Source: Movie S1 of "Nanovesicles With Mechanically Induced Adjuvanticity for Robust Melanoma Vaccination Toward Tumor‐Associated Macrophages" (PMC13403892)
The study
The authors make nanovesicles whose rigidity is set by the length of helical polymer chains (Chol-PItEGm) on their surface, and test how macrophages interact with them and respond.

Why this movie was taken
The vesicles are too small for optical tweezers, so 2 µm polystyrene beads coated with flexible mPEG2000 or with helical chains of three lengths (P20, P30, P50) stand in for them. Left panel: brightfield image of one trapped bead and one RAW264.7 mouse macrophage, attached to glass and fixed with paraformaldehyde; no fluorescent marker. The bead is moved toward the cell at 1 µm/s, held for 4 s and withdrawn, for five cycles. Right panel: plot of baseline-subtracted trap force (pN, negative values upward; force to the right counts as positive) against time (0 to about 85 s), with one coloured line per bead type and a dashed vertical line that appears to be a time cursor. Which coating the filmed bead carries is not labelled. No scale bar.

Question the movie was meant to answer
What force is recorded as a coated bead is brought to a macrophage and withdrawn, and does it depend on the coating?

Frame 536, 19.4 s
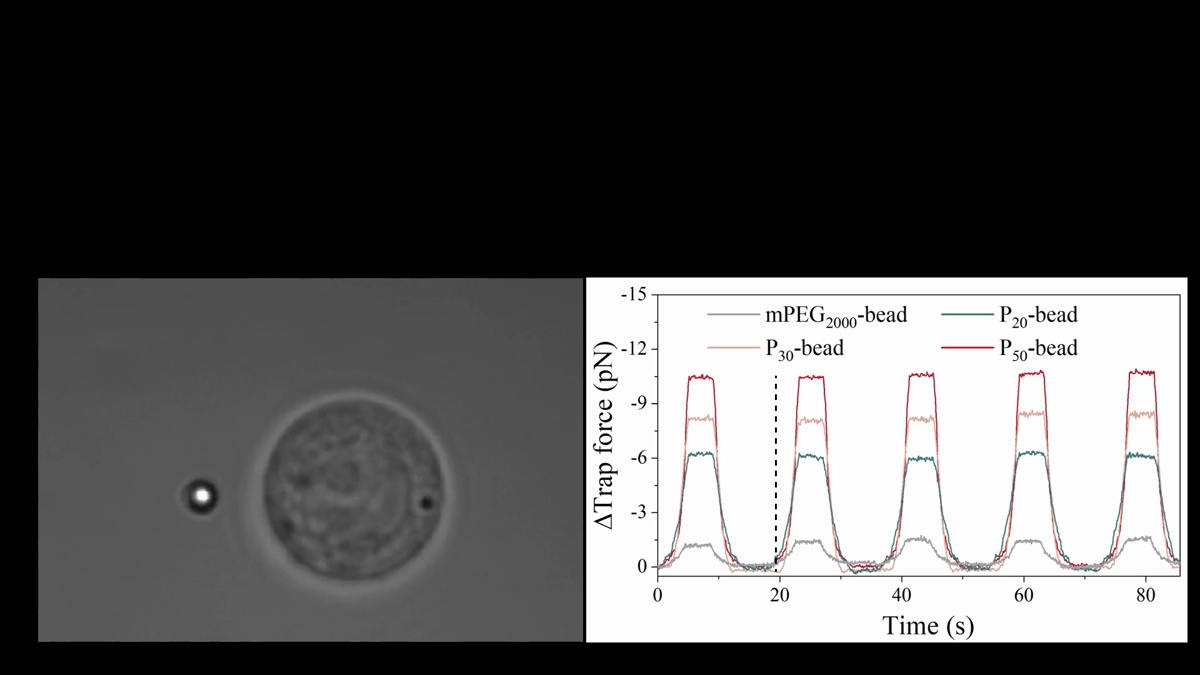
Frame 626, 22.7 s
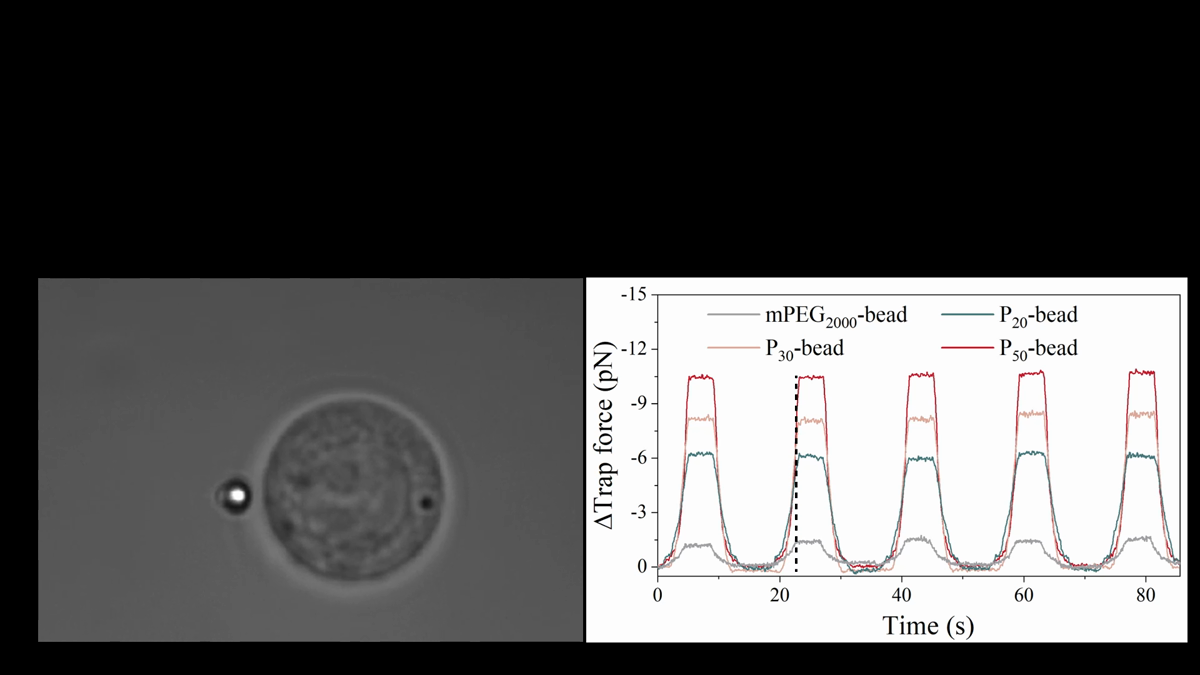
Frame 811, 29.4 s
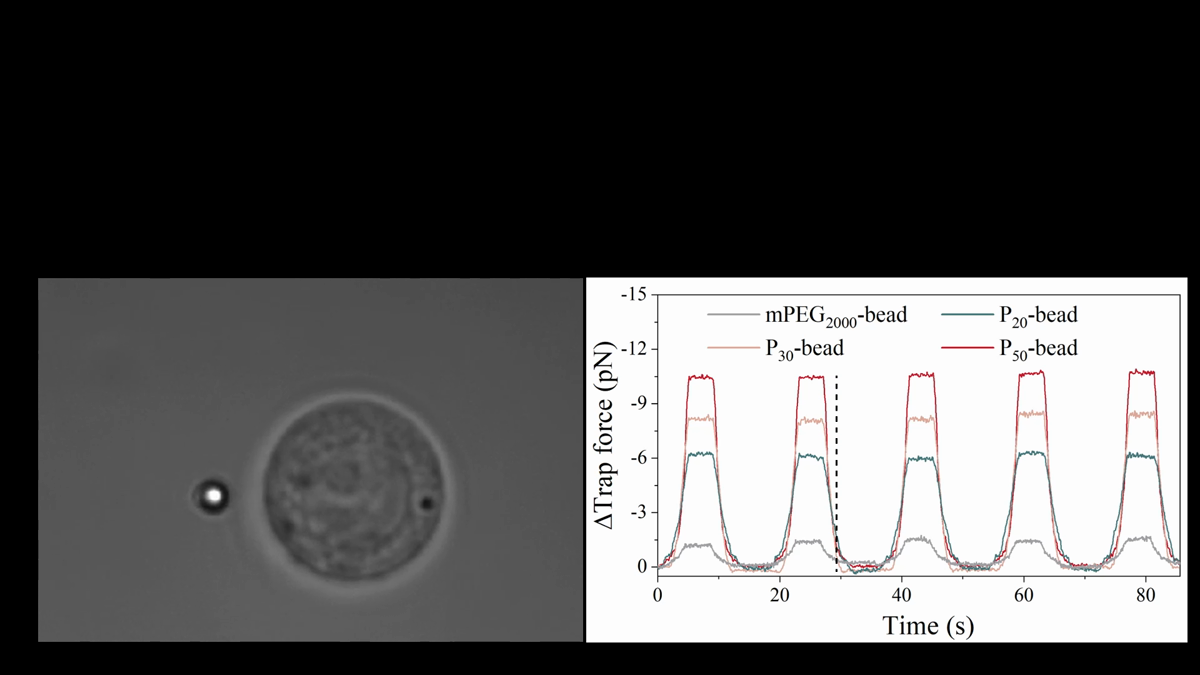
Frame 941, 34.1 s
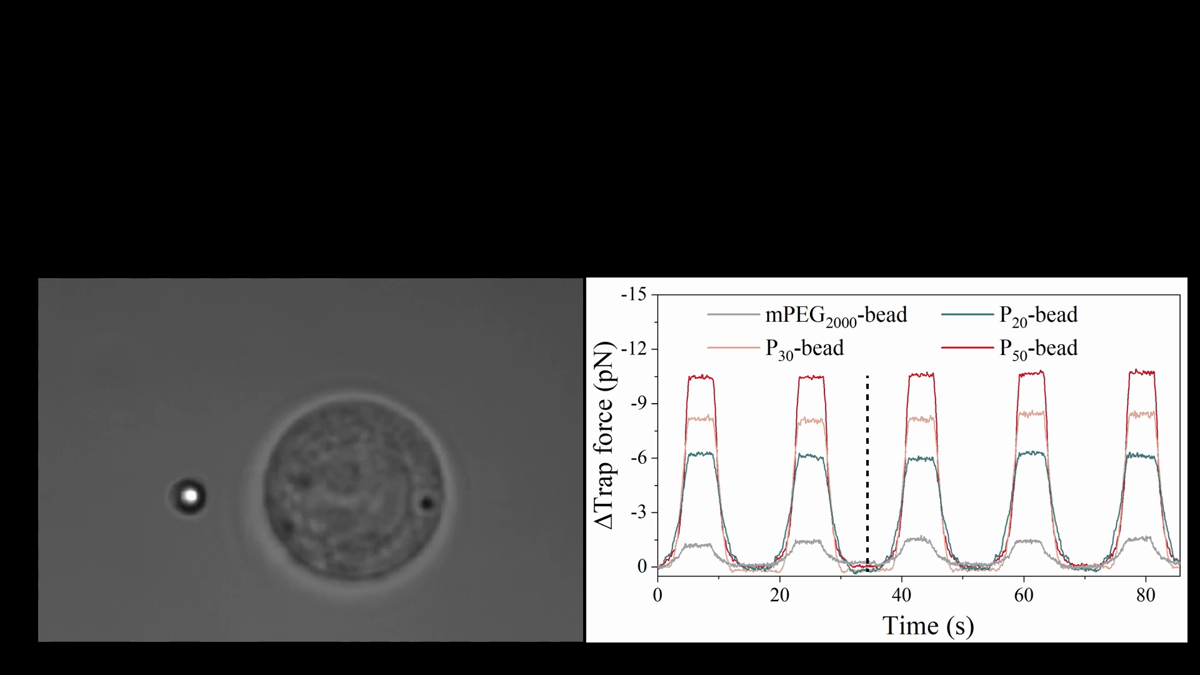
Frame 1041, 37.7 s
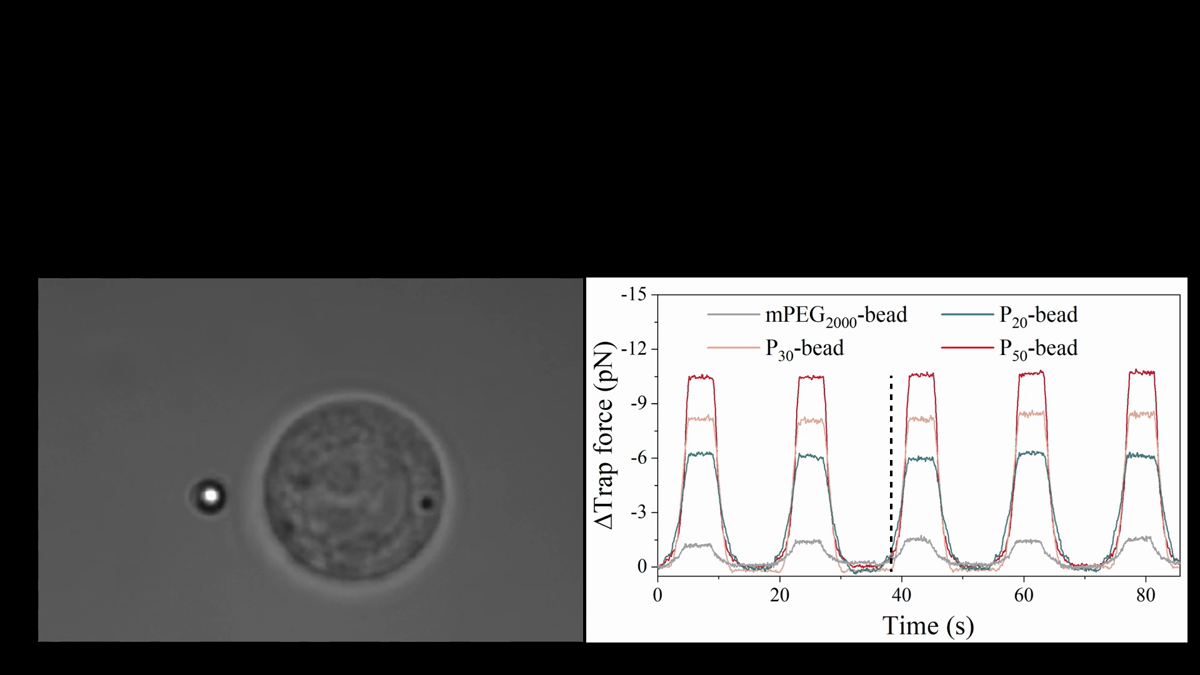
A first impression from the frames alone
Far from the cell, P20 already exceeds the largest mPEG2000 force, so a shared optical background is a poor explanation. Frames: on the second approach P20 is near -2 pN at about 21 s, more than a micron before the stop, whereas mPEG2000 never exceeds about -1.5 pN even at the hold. The notes favour optical disturbance by the cell for the long-range part. Inference: same-sized beads in the same geometry should share that disturbance, so the mPEG2000 plateau would roughly cap it (unless opposing contributions cancel). P20's excess must then come from the coating, from real protrusions or pericellular material, or from a different cell, height or gap in that recording.

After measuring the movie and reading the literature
Bead coating probably does not explain long-range force
In the one plotted recording, a P20-coated bead registers more force about 2 µm before its stop beside a macrophage than the one soft-coated bead ever does, but these distant forces do not follow coating length, and whether they are real pushes or an optical disturbance by the cell was not tested.

What causes the far force was not tested: there is one plotted recording per coating, and no movie shows mPEG and P20 beads on the same cell. The part that is seen is narrower.

A bead held in a laser trap should feel a nanometre-thick coating only when it practically touches the cell. The first reader noticed that P20 records more force far from the stop than mPEG ever does. The digitised plot agrees: at 2 µm of travel before the stop P20 averages about -2.2 pN, against a deepest mPEG value of -1.62 pN, and exceeds it in 4-5 of 5 approaches, depending on clock and baseline. At 2.5 µm this falls to 0-3 of 5. P50 exceeds it in 0 of 5 at 2 µm, so this is a statement about the P20 trace only. The time cursor matches the filmed stops.

The interpretation is half right. A single identical background added to all four traces is excluded, barring cancellation. But the cap is fragile: the paper's mPEG mean over six is 2.52 pN, and P20 exceeds that in only 0-2 of 5 cycles at 2 µm, although in 4-5 of 5 at 1.5 µm, which counts against dismissing the excess altogether. Coating is a poor replacement: plateaus rise with chain length, yet P20 exceeds P50 at 2-2.5 µm in 5 of 5 cycles and P30 falls below mPEG at 3 µm in 3-5 of 5. Chains of 24-55 repeats are nanometres long by general knowledge.

My best guess, about 50% and inferred, is a cell-proximity disturbance of the beam whose size varies between recordings. The authors subtracted an empty-trap path, which cannot remove an effect that needs the bead in the beam. P20 and mPEG have roughly similar scaled profiles, their approach and withdrawal overlap, and holds are flat. A reversible soft layer or protrusion would do the same and remains at about 30%. P50 does not fully retrace at 1-1.5 µm (0.75-1.03 pN more on withdrawal), which may be a timing error or real hysteresis.

Bead motion could have decided it, but frame jitter and steering curvature are as large as the expected 0.5 px. Whether bead and cell touch is also undecided.

The nearest opened paper, on trapped bacteria, found repulsion from about 3.5 µm and used killed cells as the control. Here the equivalent control is missing. Figure 2 could not be opened; no supplement caption read shows a scatter control. The far P20 excess should not be read as biology yet.

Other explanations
1. Real mechanical contact in the P20 recording (different cell, gap, protrusion or soft layer): about 30%. FOR: P20 rises near-linearly at about 2 pN/µm; no constant shift maps it on to P50; reversibility fits an elastic layer. AGAINST: fixed cell, no relaxation during holds, no protrusion visible in the gap, though the filmed coating is unknown and thin structures would be invisible. Untested.
2. Clock, travel, smoothing or baseline differences between traces: about 15%. FOR: mPEG starts up to 0.5 s before the others, and counts at 2.5 µm depend on the clock (0-3 of 5). AGAINST: P20 and P50 onsets agree within about 0.2 s, and P20 > mPEG survives all four choices.
3. Long-range force specific to the coating: about 5%. FOR: plateaus follow chain length. AGAINST: tails do not; nanometre chains.
4. One identical optical background in all four curves: rejected unless opposing contributions cancel (P20 minus mPEG is about 1.7 pN at 2 µm).

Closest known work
PMC13403892 (source, opened): same curves; the tail is not analysed in the passages read.
PMC4201752 (opened): nearest known. Force between two trapped bacteria starts at about 3.5 µm centre-to-centre and reaches 0.25 pN at 2 µm; heat-killed cells show no repulsion, so motility is blamed. Same: a repulsive force before contact, recorded on approach. Different: a bead and a fixed cell have no motility, forces are about ten times larger, and that paper has the controls missing here.
PMC8468094 (opened): red cell pushed laterally on to a trapped bead; force arises when the cell intercepts the bead. No far tail or coating comparison.
PMC9813155 (opened): trapped particle pressed into vesicles; its model has only trap stiffness far outside. Vesicle, not cell.
PMC13320001 (opened): review including virus-coated beads on cells, reporting rupture forces on withdrawal; none seen here.
PMC8626468 (abstract opening only): beam deformations by regions of higher refractive index, the optical principle.
Left as new: only the unexplained excess of one P20 trace. Ten searches of titles and abstracts found no paper on this comparison.

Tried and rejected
1. Bead-lag test, inconclusive. At 0.2 pN/nm a 10 pN force should hold the bead back about 0.5 px. Over 10 ramps the residual is 0.19 ± 0.14 px in the last 0.5-3 px, but with a 0.51 ± 0.11 px hump at 6-10 px; an injected P50-like lag moved the last bin by only 0.4 px. Jitter and steering are as large as the signal.
2. Constant gap shift of P20 against P50: required shifts run from 0 to about 0.8 µm; rejected.
3. Contact in the image: dark bead ring and cell border stay about 11 px apart at the hold. No scale bar and a defocused ring, so undecided.
4. First mPEG mask caught line overlaps; replaced.
5. Withdrawn from my first draft after a check: that P20 passes the mPEG maximum as far as 2.3-2.5 µm (0-3 of 5 at 2.5 µm), that mPEG is clearly the longest-ranged curve (depends on clock), and that all curves mirror (P50 does not at 1-1.5 µm).

